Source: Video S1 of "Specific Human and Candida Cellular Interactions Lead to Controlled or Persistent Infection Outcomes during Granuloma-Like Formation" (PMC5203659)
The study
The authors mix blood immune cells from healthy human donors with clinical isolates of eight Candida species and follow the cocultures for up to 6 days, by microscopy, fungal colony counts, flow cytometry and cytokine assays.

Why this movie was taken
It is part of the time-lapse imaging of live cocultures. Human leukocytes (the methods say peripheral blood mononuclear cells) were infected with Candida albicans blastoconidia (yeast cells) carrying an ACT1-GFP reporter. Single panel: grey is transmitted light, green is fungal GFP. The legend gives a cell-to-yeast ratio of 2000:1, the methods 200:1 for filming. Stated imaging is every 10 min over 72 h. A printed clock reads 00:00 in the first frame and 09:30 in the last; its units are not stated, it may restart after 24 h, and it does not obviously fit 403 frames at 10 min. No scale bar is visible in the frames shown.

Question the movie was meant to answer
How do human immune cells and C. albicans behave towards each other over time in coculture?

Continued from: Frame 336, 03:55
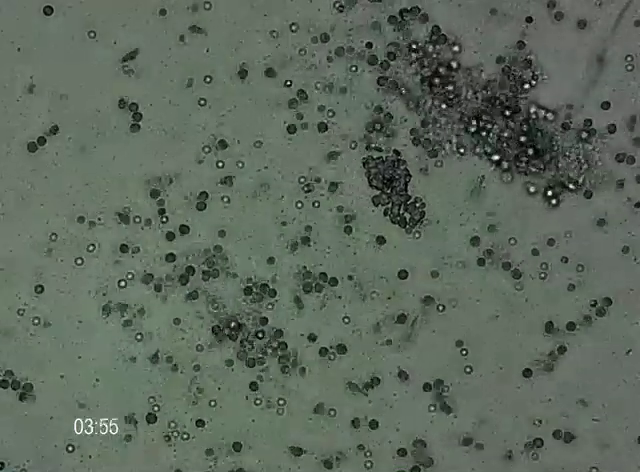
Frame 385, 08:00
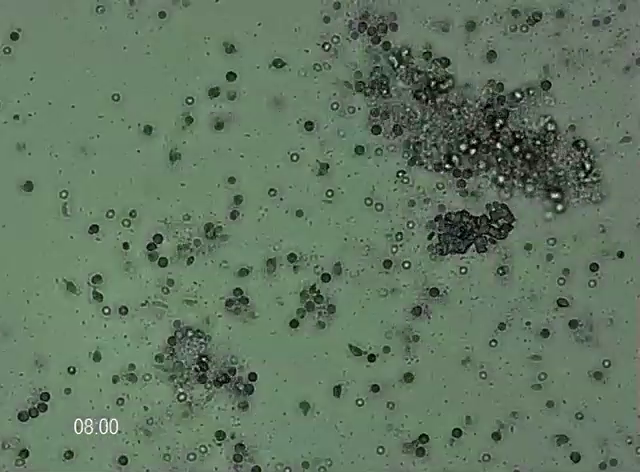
The leukocytes keep covering the *Candida*, but their coat changes from a narrow, dense column to a broader mass with much granular material between the round cells. It broadens by 06:00 and stays granular through 08:00. Cells have probably spread apart or died, leaving debris; hidden yeast cells could also look granular. The long filament fades after about 07:00 without clearly extending. No hypha breaks out, and no distinct GFP rises above the brighter background, so survival remains unresolved.

The loose group regathers by 04:35, then repeatedly splits. Its granular patch persists at 06:40, trails a chain of cells at 07:20, and retains only a few at 08:00 as the chain breaks up. Cells therefore exchange around a lasting patch, favouring a sticky substrate over stable cell-to-cell bonds.

The large aggregate turns against the coat and touches it at 05:25–05:30, then lies clear again from 05:35. After 07:20 it swings through a wide angle, keeping both lobes. Its angular, tightly fitted units differ from round leukocytes, so I was too quick to treat them as such. Clumped erythrocytes are possible, and would help explain why contact with the coat does not become fusion.

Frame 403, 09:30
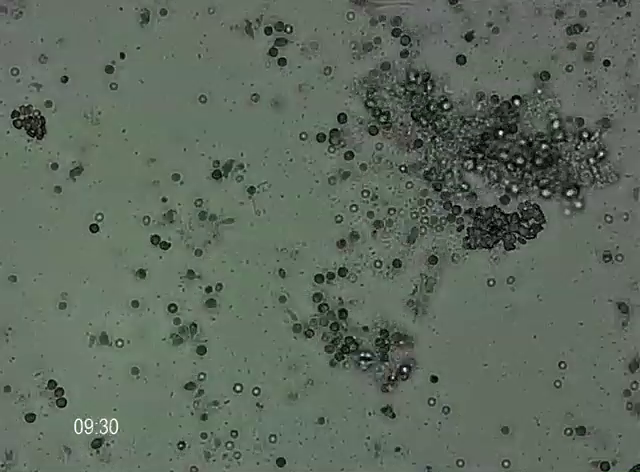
The leukocytes in the loose group gather and disperse once more. They join neighbouring clumps into a row by 08:15, pack into a column by 08:30, stretch into a chain by 08:45, contract by 09:00 and then loosen. Their granular material travels toward the coated fungus with them, so the sticky substrate I proposed is not fixed to the dish; probably cells and debris, or hidden yeast, cling weakly together.

The large aggregate tilts and swings back as one body close to the *Candida* coat. Round cells fill the gap between them, but no fusion is evident.

The coat stays broad and granular, with bare pockets between its cells. Thin strands and an elongated body appear beyond the large aggregate at 08:45, but any GFP there is hard to separate from the raised background, so hyphal escape is unproven.

By the end, about 33.5 h if the clock restarted at midnight, leukocytes still cover the fungus without visible breakout. That fits containment through constant cell turnover; killing remains undemonstrated.

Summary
Leukocytes surround filamentous *Candida* with a mobile, multicellular coat rather than one cell engulfing it. At 00:00–00:45, GFP marks parts of a flexible, probably hyphal bundle with a few leukocytes against it. By 04:45 cells have crowded along it into two aggregates joined by a cell-lined shaft. In other work, dectin-1 helps macrophages take up and fold hyphae, and folding damages hyphae and slows their growth (PMC8053999). Such recognition, with chemokines and adhesion holding later arrivals, probably acts here.

The coat then closes its gaps (08:50), shortens (11:55) and forms a dense core by 14:10. Afterwards its core persists while its flank repeatedly loses and regains cells. GFP goes in and out of view: hypha hidden after 06:05 shows again at 07:30, and the last clear segment is at 10:00. From 06:00 on the second day the coat is broader and granular, as at 09:30 (33.5 h at five minutes per frame), suggesting cell loss, debris or hidden yeast. Elsewhere, loose groups assemble and disperse around granular material, while compact aggregates travel, turn and touch other cells without lasting fusion.

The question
The movie answers the question partly. Leukocytes gather selectively on *Candida* and stay as a population: compare 00:00 with 04:45, then 14:10, 23:45 and 09:30. A bare GFP-positive hypha at the far end keeps about the same exposed length for an hour before cells advance over it, and no clear breakout follows. This fits containment, with growth already slowed before cover.

Killing is not shown. GFP loss could reflect cell cover, defocus, compression, reduced expression or fungal death. In the paper's companion coculture movie GFP also fades as cells coat the hyphae, but bright patches return inside the granular mass and last to its end, so hidden fungus can keep its reporter. Pale, GFP-poor hyphae there join GFP-positive ones, so the pale filament here (01:40–07:00) may also be fungal. Uptake is never resolved, and recruitment cannot be fully separated from retention of chance arrivals. Without leukocyte-free *Candida* or uninfected leukocytes for comparison, neither movie can show that immune cells caused the restraint.

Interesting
1. The coat keeps its core while cells exchange at its flank, and later turns granular (14:10, 23:45, 09:30). Containment may depend on continual replacement of cells. Turnover is fairly certain at the flank; death is a guess. Tracking sparsely dyed leukocytes, with a death dye and confocal imaging of a constitutive fungal label, would test both, and plating recovered coats would test fungal survival.

2. The large compact aggregate has angular, tightly fitted units. It stays against a loose leukocyte group for about two hours (21:00–23:00) and touches the coat itself (01:50 and 05:25 on the second day), yet always parts intact. It may be clumped erythrocytes or a leukocyte cluster with little free adhesive surface. Its cohesion is clear; its identity is uncertain. CD235a, CD45 and CD41 staining would distinguish red cells, leukocytes and platelets.

3. Loose leukocyte groups repeatedly reassemble around mobile granular material (23:45, 03:25, 09:00). Platelets, extracellular DNA or hidden yeast could make it sticky. The association is moderately sure; the cause is unknown, and local flow could contribute. Platelet, DNA and fungal-wall staining, platelet depletion and bead tracking of flow would separate these.

